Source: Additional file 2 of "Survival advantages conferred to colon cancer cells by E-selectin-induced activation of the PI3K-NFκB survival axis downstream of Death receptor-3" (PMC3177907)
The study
The authors examine how human HT29 colon carcinoma cells interact with E-selectin, an adhesion receptor on endothelial cells, and what Death receptor-3 (DR3), a receptor on the cancer cells, does in adhesion, signalling and survival.

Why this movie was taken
It is the anti-DR3 antibody condition of a flow-chamber adhesion assay; a companion movie uses an irrelevant control antibody (MOPC21). Human umbilical vein endothelial cells (HUVECs), grown on gelatin-coated slides, were treated with IL-1β (20 ng/ml, 4 h) to induce E-selectin and placed in a laminar flow chamber at a shear stress of 1 dyne/cm2. Live HT29 cells (2 × 10^6 per assay), stained with Calcein AM (green, live-cell dye), were treated with anti-DR3 antibody (clone B65) for 30 min, then introduced into the medium circulating over the HUVECs, which were not Calcein-stained. Single panel, fluorescence microscope, ×20. Frame interval, total duration and scale are not given; no clock or scale bar is visible in the frames supplied.

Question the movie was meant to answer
How do HT29 cells treated with an antibody against DR3 behave when they flow over E-selectin-expressing endothelial cells?

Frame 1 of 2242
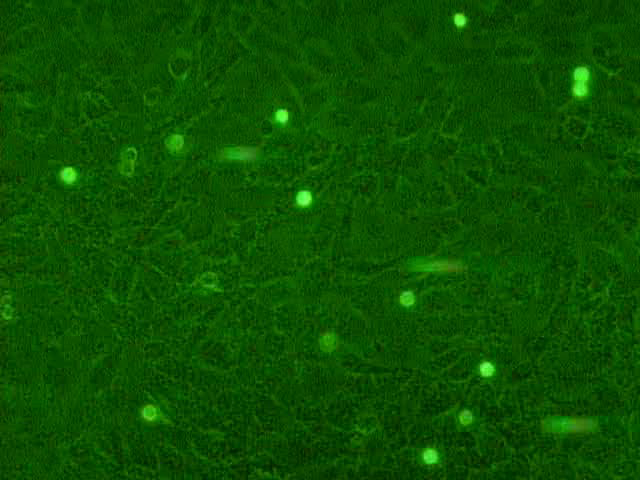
This flow chamber recreates the first step by which circulating tumour cells lodge in a vessel. IL-1β drives HUVECs, typically through NF-κB, to make E-selectin and display it on their surface. In other work, E-selectin's lectin domain binds sialylated, fucosylated glycans such as sialyl Lewis a and x on colon carcinoma glycoproteins. These bonds form and break fast enough for a cell to tether, roll and sometimes arrest under shear. DR3, a TNF-receptor family member, is one candidate ligand carrier on HT29 cells. The experiment asks whether antibody B65 changes this contact, perhaps by masking DR3 or by clustering it and triggering signalling; other ligands could still support binding.

HT29 cells are already in two motion states. About a dozen appear as compact, round bodies, including a touching pair, so they are stationary or moving slowly within one exposure, probably held on the endothelium. Three others smear into parallel streaks several cell diameters long, as expected of cells carried freely by the flow. Retained calcein shows that the bright cells have working esterases and intact membranes; dimmer ones may hold less dye or sit out of focus. The unstained HUVECs form the faint, textured layer beneath. One frame cannot separate rolling from firm arrest, or show an antibody effect.

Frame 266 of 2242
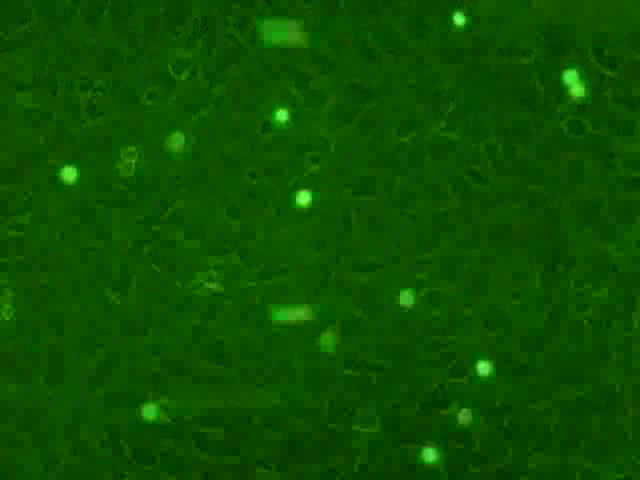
Most of the attached HT29 cells are firmly arrested or moving too slowly to resolve here. Eleven single cells hold essentially the same sites from frame 1 to 266, moving far less than a cell diameter. Under 1 dyne/cm2, this implies enough bonds at each contact to resist drag, though the movie cannot say whether E-selectin alone supplies them.

The touching pair behaves differently. One partner shifts gradually by about half a cell diameter along the flow axis while the other barely moves, so the doublet pivots. Probably one cell is anchored and the other is held mainly by its neighbour or by bonds that break and re-form.

Other HT29 cells keep streaking past, and none seen in the sampled frames has joined the attached set, which stays at 13. Low capture would fit B65 masking a ligand, but brief tethers could be missed, and only the MOPC21 control can test that. Retained calcein shows no obvious loss of membrane integrity.

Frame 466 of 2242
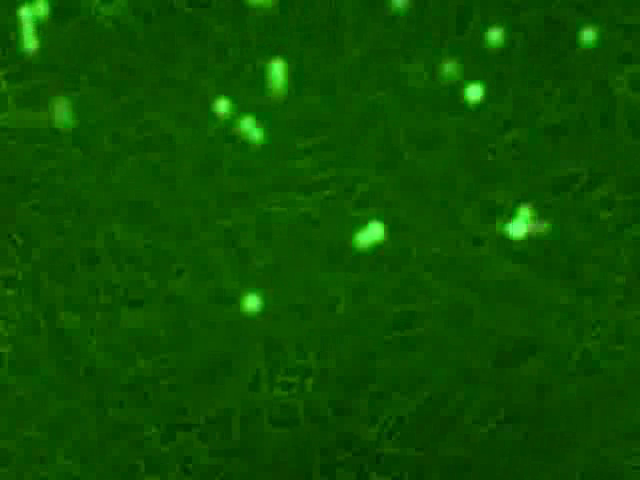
The original HT29 cells hold through frame 366: all 13 keep their sites, although one passing cell streaks right beside an arrested one without visibly dislodging it or staying. No capture is seen in these samples, but brief tethers could still be missed.

The view then pans across the flow axis. HT29 cells and HUVEC landmarks shift together, so this is not rolling or detachment; the shared shift simply fits cells fixed to the monolayer. The current cells occupy a different patch, so their number cannot be compared with the earlier 13 as gain or loss.

This patch holds several pairs and small clusters as well as single cells, whereas the first had one pair. Clumps may have arrived preformed, held by HT29 cell–cell adhesion, or attached cells may have captured passing neighbours. Bivalent B65 bridging cells is another possibility. Clearly, B65 has not abolished attachment, but only the MOPC21 control can show whether it reduced it.

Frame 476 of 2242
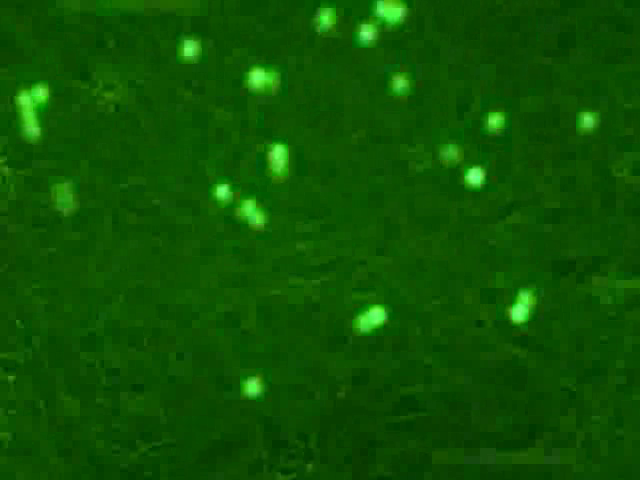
The HT29 cells on this patch stay bound while the flow brings others past them. As the pan continues, the attached singles, pairs and left-hand cluster keep their spacing, so no rolling is resolved over these ten frames. Cells now entering at the leading edge were uncovered by the pan, not captured.

One near-miss is traceable. A smeared body beside the right-hand doublet reappears next to the central doublet, then as a streak farther left, on nearly one line relative to the bound cells. This is probably one HT29 cell passing two pairs at nearly three cell diameters per frame, too fast for stable rolling, so the apparent third cell at the right-hand doublet was a passer-by.

Its path suggests that passing close in projection does not ensure capture. It may have travelled above the reach of E-selectin, or formed too few bonds; attributing this to B65 requires the MOPC21 control. Fainter, longer streaks probably mark cells higher in the flow, where fluid moves faster.

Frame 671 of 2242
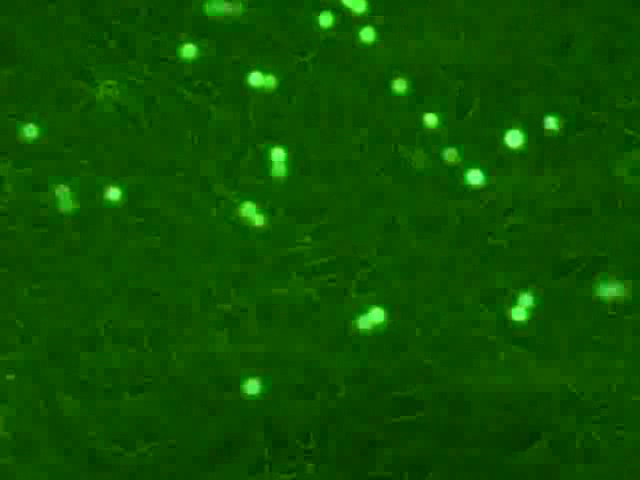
HT29 cells now clearly roll on the endothelium while HUVEC landmarks stay put. One single leaves its neighbouring doublet and travels five to six cell diameters downstream, quickly until frame 573, then slowly. Two others creep about two and three diameters. Such uneven travel fits E-selectin bonds breaking upstream as others form downstream, with local bond number probably setting the pace. Cells that look bound over a few frames can therefore be slow rollers.

An incoming HT29 cell appears beside one roller at frame 573, advances about three diameters, then nearly stops by 606: the first convincing capture. Contact with the roller may have slowed it.

The four-cell chain pivots around its upstream cell until it lies nearly along the flow. A gap then opens beside that anchor, and by 661 only the anchor remains in view, so drag has apparently broken the cell–cell link before the endothelial bond.

Most doublets hold. B65-treated cells can therefore tether, roll and stick, through unblocked DR3 or other ligands; any reduction still needs the MOPC21 comparison.

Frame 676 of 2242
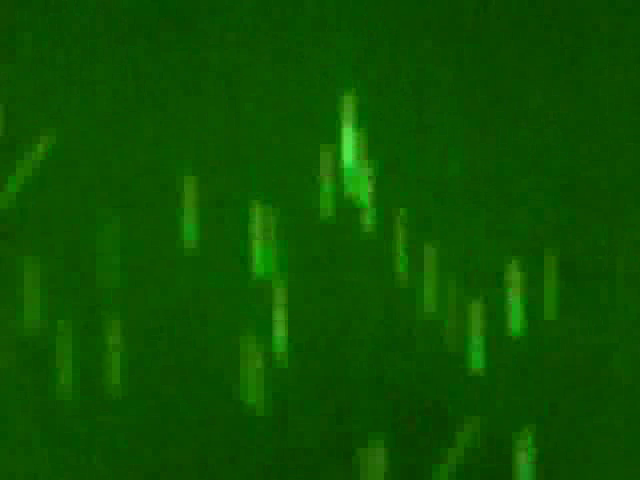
The attached HT29 cells have not let go: the view is being panned across the flow axis again, so the parallel streaks report stage motion, not rolling. Singles and doublets alike shift about nine cell diameters in five frames with their spacing kept, and a faint HUVEC landmark appears to shift with them. Their endothelial contacts therefore persist, although this blur would hide slow creeping.

Two slanted streaks stand apart. They fit HT29 cells still carried by the flow, with their downstream travel adding to the pan, roughly three diameters within a single exposure. The two smeared bodies at frame 671 are missing from the positions the pan predicts, so they were passers-by too, perhaps these same cells.

The newly uncovered strip holds few obvious attached cells. Capture may be patchy because E-selectin varies between HUVECs or because bound cells help recruit others, but blur could hide dim cells. Nothing here isolates a B65 effect.

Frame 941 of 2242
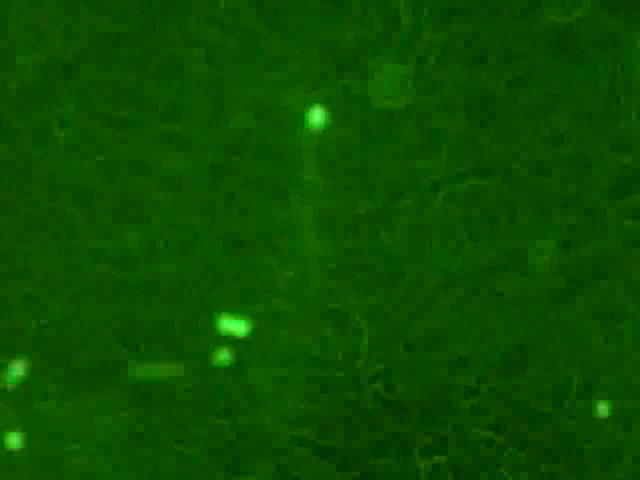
The HT29 cells on these newly surveyed patches are held firmly rather than rolling. As the view pans, seven cells keep their spacing from frame 720 to 764, and eight or nine others do so from 809 to 853. Each group shifts with HUVEC landmarks, so any slip is well below a cell diameter. Pairs also keep their orientation, unlike the pivoting doublet and chain seen earlier, so both partners may be anchored to the endothelium. Probably each contact has enough bonds that when one breaks the others still carry the load. These are different cells, so they do not show rollers maturing into arrested cells.

The supply of cells continues, with streaks passing and no capture resolved. The current patch holds only a handful of bound cells over textured HUVECs; this strengthens the case for patchy capture, perhaps from uneven E-selectin or local flow, but is not evidence of detachment. B65-treated cells can therefore sustain firm adhesion, though how commonly compared with MOPC21 remains open.

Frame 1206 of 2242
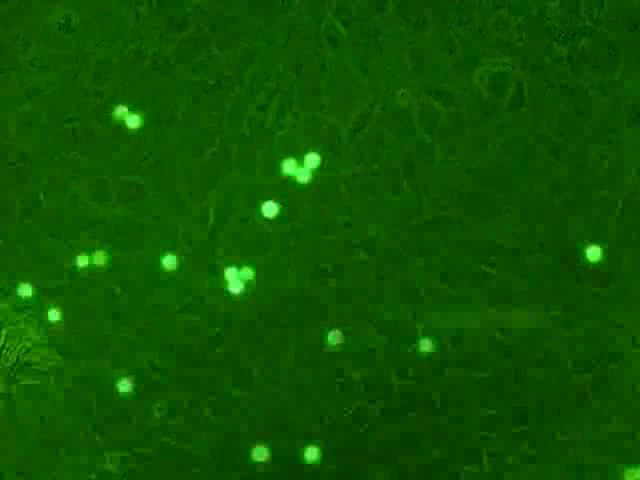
The HT29 cells mostly hold fast while the view surveys more endothelium. The pan now runs along the flow axis, so the parallel streaks at frame 1029 are bound cells blurred by stage motion: their spacing survives before and after, and a HUVEC landmark initially moves with them. From 1118 to 1162, most cells again keep their spacing, but one single slips about two-thirds of a diameter downstream. Its bonds probably turn over without enough new ones to stop it, so creeping and arrest coexist on one patch.

The current patch carries about 20 attached cells, including two pairs and two triplets, against a handful at 941. That supports uneven capture, not accumulation over time, because these are different sites. The compact triplets fit neighbours aiding capture, preformed clumps or B65 bridging; none was seen assembling. Faint streaks show cells still passing, with no new capture resolved. Only matched MOPC21 fields could show whether B65 reduces adhesion.

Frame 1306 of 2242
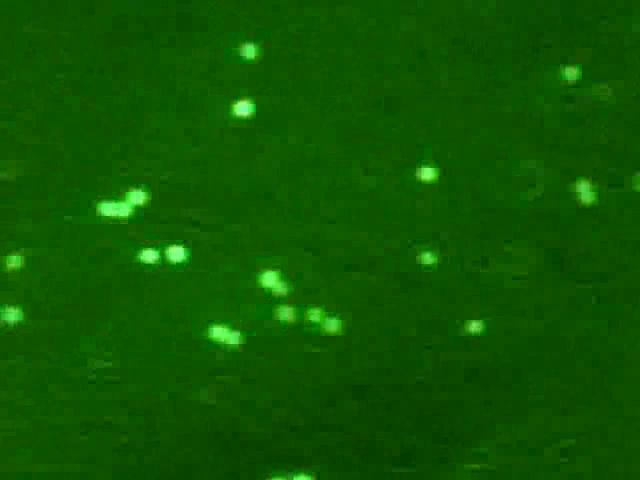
HT29 cells on this endothelium are resisting the same flow with very different grip, so rolling, creeping and arrest sit side by side. Measured against fixed neighbours, which moves with the view discount, one single rolls eight to nine diameters downstream between frames 1206 and 1273 in bursts. It jumps about two diameters in the first few frames, almost stops from 1237 to 1249, then runs again, so its load-bearing bonds probably fail and re-form by turns. It brushes a stationary cell at 1257 and lies nearly one and a half diameters past it by 1273. Contact alone therefore need not capture a roller, which tempers the idea that neighbours aid capture.

Another HT29 cell creeps steadily for about one diameter from 1256 to 1306, while a cell close by holds its site. Nearby cells share much the same shear, so the difference probably lies in local E-selectin or each cell's ligand density.

One touching pair begins to turn: between 1277 and 1306 its brighter cell moves most of a diameter downstream while the dimmer partner lags, so the two probably grip the endothelium separately. The loose group of three beside it keeps its spacing. At 1289 a free cell streaks against a bound one, and by 1306 the bound cell remains alone. B65-treated cells thus still roll and hold; only MOPC21 fields could show whether the balance shifted.

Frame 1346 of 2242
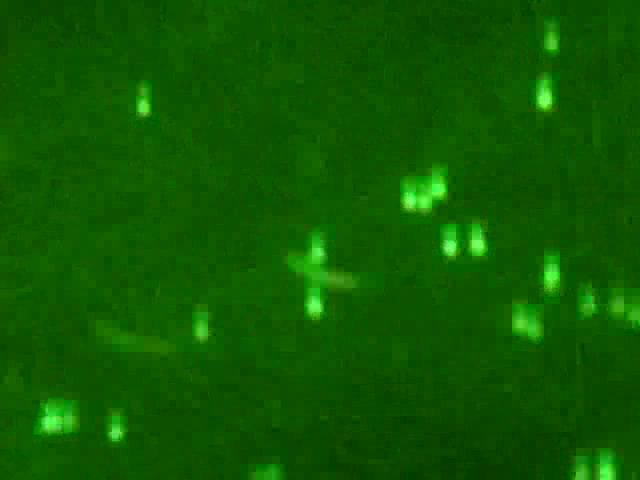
HT29 cells here also roll as a joined pair, not just singly. Relative to stationary neighbours, the turning doublet near the lower cluster creeps about one diameter downstream between frames 1306 and 1341. Its brighter cell leads at first; the dimmer partner then swings up from behind until the two lie side by side across the flow. So attachment to a partner does not guarantee arrest. Probably the two cells release and re-form E-selectin bonds by turns, each pivoting about whichever is better held. The neighbouring pairs, the single and the triplet hold their spacing, so grip still varies locally.

The view shifts downstream by 1333 and then across the flow at 1346; the parallel smears there are bound cells moving with the stage. Newly exposed HT29 cells were therefore already attached.

Probably one free cell passes between two bound singles at 1333 and is well downstream by 1339, covering nearly three diameters per frame without capture. Two slanted streaks at 1346 are other cells in transit. These misses alone cannot reveal a B65 effect.

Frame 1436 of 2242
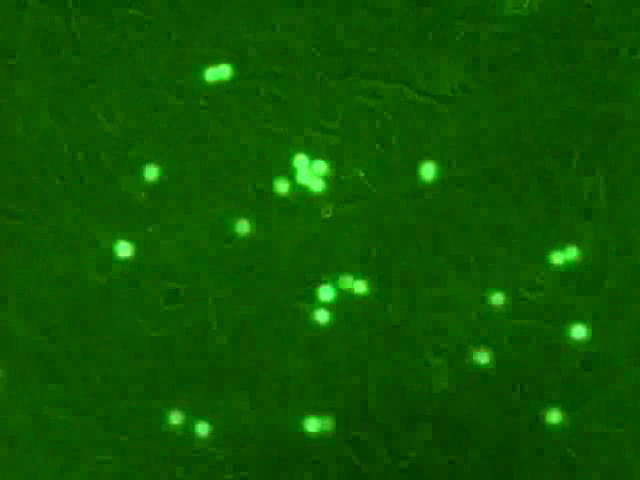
HT29 cells continue to span firm arrest, creeping and rolling on neighbouring patches. The view moves repeatedly, so fixed neighbours provide the reference. One single creeps about two diameters downstream between frames 1361 and 1421, while nearby pairs and a triplet hold their spacing. That slow, sustained travel fits a balance of bond breakage and renewal without enough bonds to stop it. The turning doublet goes further: by 1369 its dimmer cell, once upstream, has swung ahead of its partner, so cell–cell adhesion survives while the endothelial contacts turn over.

A second single slips about one diameter from 1406 to 1421, then advances about two more by 1436, although its neighbours stay fixed. Its faster travel may mean it crossed endothelium with less E-selectin or lost load-bearing bonds. Slow rolling therefore need not mature into arrest.

The current patch carries roughly two dozen cells, including a compact cluster and a loose group. The stage movement uncovered many of them, so they show neither recent capture nor clustering in progress. One cell streaks by freely at 1406. B65-treated cells thus populate this patch well, but MOPC21 fields are needed to judge reduced binding.

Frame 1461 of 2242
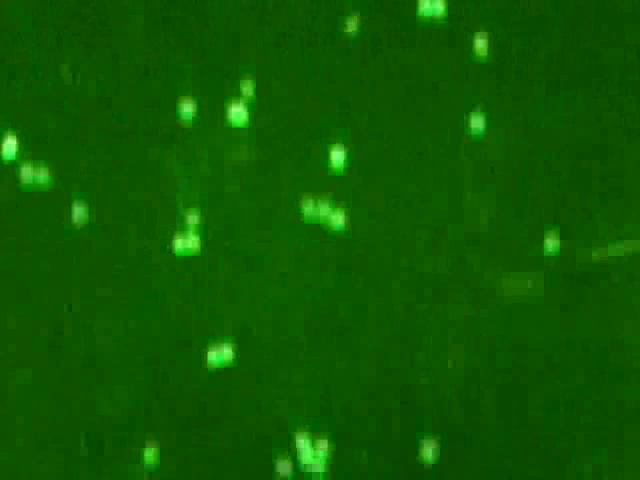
One rolling HT29 cell brakes almost to arrest, probably because it is gaining E-selectin bonds, or stronger ones, faster than drag can break them. Probably the fast roller of the last interval, it advances about half a diameter by frame 1440. It then creeps only about a quarter more by 1453, while fixed neighbours hold their sites. No HT29 cell touches it, so neighbour contact is not needed for braking. Entry onto endothelium richer in E-selectin, or flattening of its contact, could explain this. The view moves across the flow before lasting arrest can be confirmed.

The compact cluster, loose group and doublets keep their arrangements, and the cluster stays intact as it shifts with a faint monolayer landmark through 1461. Its bonds, both between cells and to the endothelium, therefore resist drag over this interval. The newly exposed pairs and triplets were already attached. A slanted streak is probably a free cell in transit. B65-treated cells can thus brake as well as roll; MOPC21 must show how often.

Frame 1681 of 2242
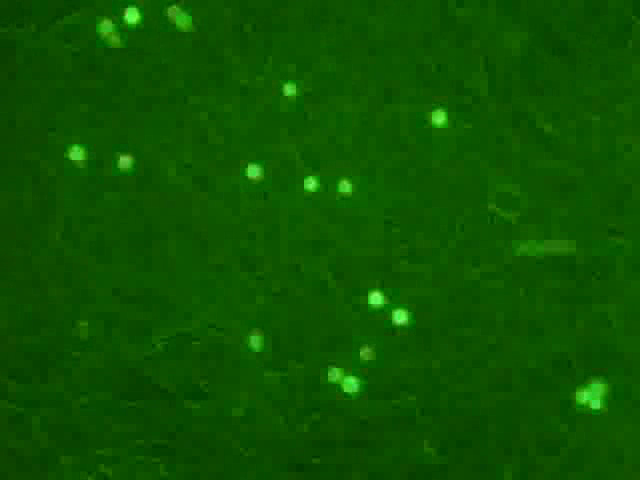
HT29 cells are losing grip, creeping or holding on one patch. The view settles, and fixed cells and a ring-shaped HUVEC landmark serve as reference. One single beside a doublet rolls nearly five diameters downstream between frames 1534 and 1569, passing another bound cell, then detaches. It covers about four diameters by 1573 and six more by 1577, blurred within each exposure, and is out of view by 1581. Its bonds probably failed faster than new ones could form, and because it still travels more slowly than most free cells it is probably leaving close to the endothelium.

One cell of a touching pair moves steadily away, about two diameters by 1681, while its partner stays. Contact between them was therefore weaker than drag, or was only a passing touch. A third single slows as it covers about three diameters, closing on a stationary neighbour without yet touching it. Another creeps about half a diameter.

The compact triplet and most other cells hold. Free cells streak past, with no capture resolved. B65-treated cells thus form both durable and failing contacts; MOPC21 fields must show whether failure is more common.

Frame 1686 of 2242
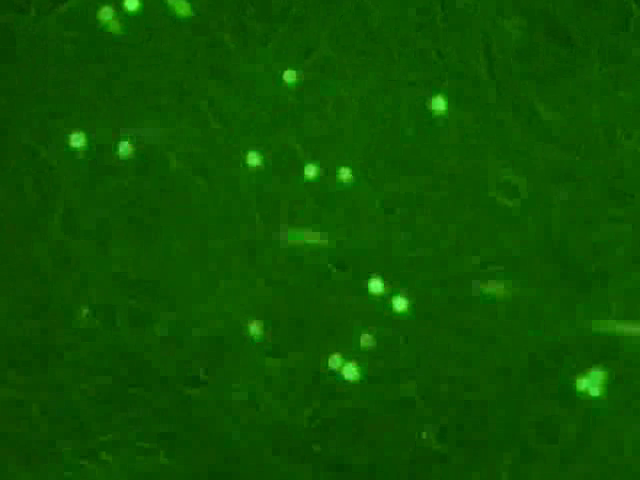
The attached HT29 cells keep their grip while free cells pass. All of the bound singles, doublets and the triplet shift by less than a diameter across the flow with their spacing unchanged, and the ring-shaped HUVEC landmark moves with them. The stage has resumed panning, so this is neither rolling nor detachment. The single that was closing on its neighbour gains no measurable ground, but at its earlier pace it would advance too little in five frames to show, so arrest cannot be inferred.

One free HT29 cell probably crosses about 13 diameters downstream, since a streak lies on nearly the same line in both frames once the pan is removed. It stays about three diameters from the nearest bound cells, so this miss says nothing about neighbour-aided capture. Two other streaks are newly visible; the shorter, dimmer one may travel slower, perhaps nearer the endothelium. No capture is resolved, and the interval is too brief to judge any B65 effect.

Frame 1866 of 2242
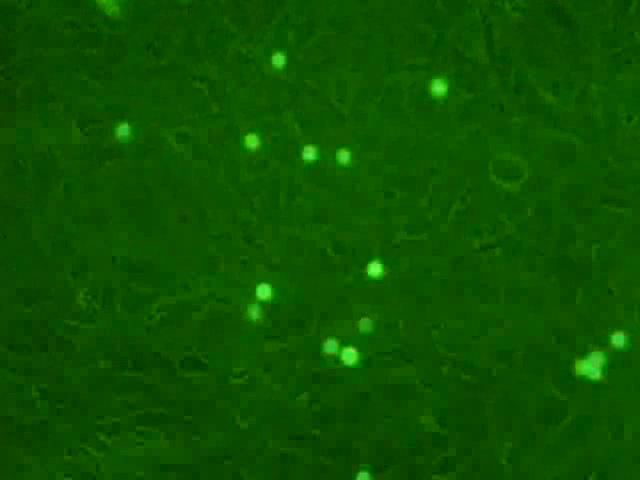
HT29 rollers are passing bound neighbours in bursts, so near-contact slows but does not necessarily trap them. The single that was closing on a stationary cell gains only about half a diameter by frame 1746 and almost touches it. It then probably lets go, covering about 3.5 diameters by 1776, and continues unevenly until it lies close to a dimmer bound cell, over seven diameters from its start. Load-bearing E-selectin bonds probably fail in clusters, then re-form downstream.

A second roller brakes after a similar burst, down to about a fifth of a diameter over the last interval, with no neighbour near it in view. Another accelerates and leaves downstream after 1806, and one single creeps two-thirds of a diameter. An HT29 cell enters between 1776 and 1806, already slow, and creeps closer to the triplet; where it was captured is unseen.

The triplet, doublet and several singles hold their spacing relative to the HUVEC ring landmark. Firm and unstable contacts thus persist after B65, but only MOPC21 can show whether B65 shifts the balance.

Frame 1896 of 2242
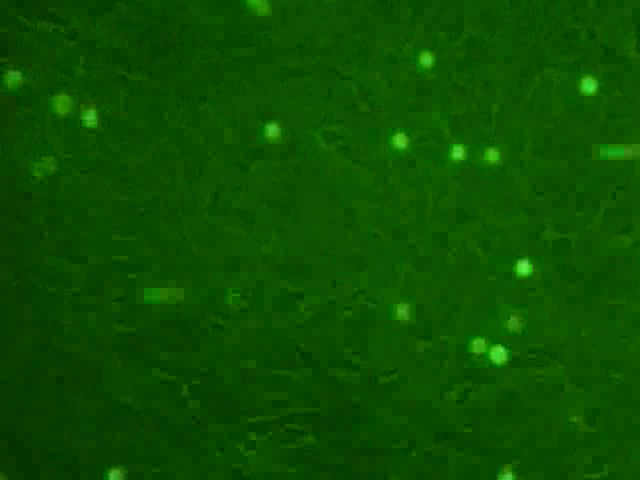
One HT29 cell loses its last endothelial bonds and re-enters the flow. Measured against fixed neighbours, because the view is panning along the flow axis, the roller beside the dimmer bound cell passes it and covers about four diameters by frame 1891, slowest just before release. At 1893 it is a short smear about two diameters from its place at 1889, and at 1896 a streak on the same line lies roughly eight diameters farther on. This acceleration, caught partway, makes detachment more likely than an unrelated passer-by. Slowing therefore need not mean secure attachment: a few bonds may carry all the load, and fail together.

A newly uncovered single holds until 1881, then creeps about 1.5 diameters toward a stationary dim cell, fastest from 1885 to 1889 and more slowly afterwards. Its bonds are probably turning over, with some re-forming as it moves. The dim former neighbour, the doublet and most singles stay put. B65-treated cells can thus detach after rolling, but MOPC21 must supply the normal rate.

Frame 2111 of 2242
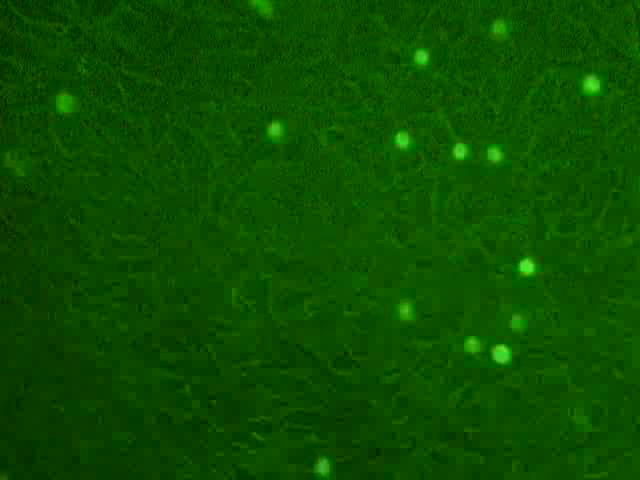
HT29 contacts now loosen and tighten independently on one patch; the view is nearly still, so these movements are real. The single creeping toward the dim cell touches it, slides around it by frame 1968, slows once just past it, then leaves view by 2039. The neighbour stays put, so touching did not hold the mover.

A roller at the lower edge covers about ten diameters, bursting and then braking almost to a stop without touching a neighbour, probably as E-selectin bonds accumulate. Another rolls out of view. One capture is resolved: a smeared HT29 cell enters on the upstream side at 2069 and is probably the compact cell about four diameters downstream at 2073. It then rolls about three diameters by 2105, ever more slowly. No bound cell lies within three diameters of it, so bonds to the endothelium alone probably braked it.

The lower doublet opens as one partner creeps roughly half a diameter after 2003, so drag is beating their cell–cell link while the other stays anchored. A faint two-lobed body, perhaps a dye-poor pair, turns as it creeps. Most other cells hold, so firm adhesion persists after B65; only MOPC21 can calibrate the balance.

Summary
IL-1β-treated HUVECs present E-selectin, whose short-lived bonds with glycans on HT29 cells can, in other work, support tethering, rolling and arrest under shear. After B65, the HT29 cells did all three while others streaked past.

The first patch was mostly static: 13 cells held through frame 366. On the next, one single rolled five to six diameters and others two to three, one passing cell was convincingly captured (573–606), and a four-cell chain broke, leaving its upstream anchor (by 661). Later pans showed uneven occupancy, from a handful of cells (941) to about 20 (1206) and two dozen (1436), which compares sites rather than accumulation over time.

From 1206 on, arrest, creeping and stop-start rolling shared patches, and one joined pair turned over as it crept (1277–1369). One roller braked without a neighbour (1440–1453); two peeled off into the flow (1569–1577, 1889–1896); and one incoming cell was probably captured away from any other (2069–2105). One patch overlaps at 1681 and 2111: nine cells kept their sites, two crept downstream and two left. The picture is frozen after about 2112, so later stillness says nothing. Calcein retention gave no obvious sign of death.

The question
HT29 cells treated with B65 still interact with the endothelium: many hold firmly, some creep, some roll unevenly, some let go, and many pass without capture. Firm holding is clearest at 1–366 and 1681–2111, rolling and capture at 466–671, and mixed behaviour at 1206–1306 and 1681–1896. New capture was rarely resolved.

Alone, this movie cannot show what the antibody changes. The companion MOPC21 movie holds about 36–42 attached cells in each settled field, against 8–19 here, with only slightly more cells passing per frame (about 1.8 against 1.3). Cells moving more than a diameter were also rarer there: 8 of about 130, against 14 of about 100 here over a shorter time. This fits B65 lowering, and perhaps loosening, adhesion. It is one run of each with fields chosen by the operator, so it supports rather than proves a reduction. Neither movie assigns residual binding to unblocked DR3, other E-selectin ligands or other adhesion molecules.

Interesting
1. Neighbouring HT29 cells differ sharply in grip (1206–1306, 1681–2111). This is clear; the cause is not. E-selectin may vary among HUVECs, or DR3 and sialyl Lewis ligands among HT29 cells. Staining both after tracking, then repeating on uniform E-selectin, would separate these.

2. Cell–cell links can fail before endothelial anchors: the chain breaks (by 661) and a doublet opens (2003–2111). Yet another pair stays joined while it turns (1277–1369), and rollers pass neighbours they touch. The movements are fairly certain; the mechanism is a guess. Clusters could shed cells downstream, or bivalent B65 might create weak bridges. Comparing Fab fragments, intact B65 and MOPC21, and counting clumps before perfusion, would test this.

3. Occupancy varies strongly among patches (941, 1206, 1436). Uneven E-selectin, local flow or recruitment by bound cells could explain it. I am moderately sure it is real, since the pans did not sample sites evenly. Tiled imaging with E-selectin staining and flow tracers would test it.

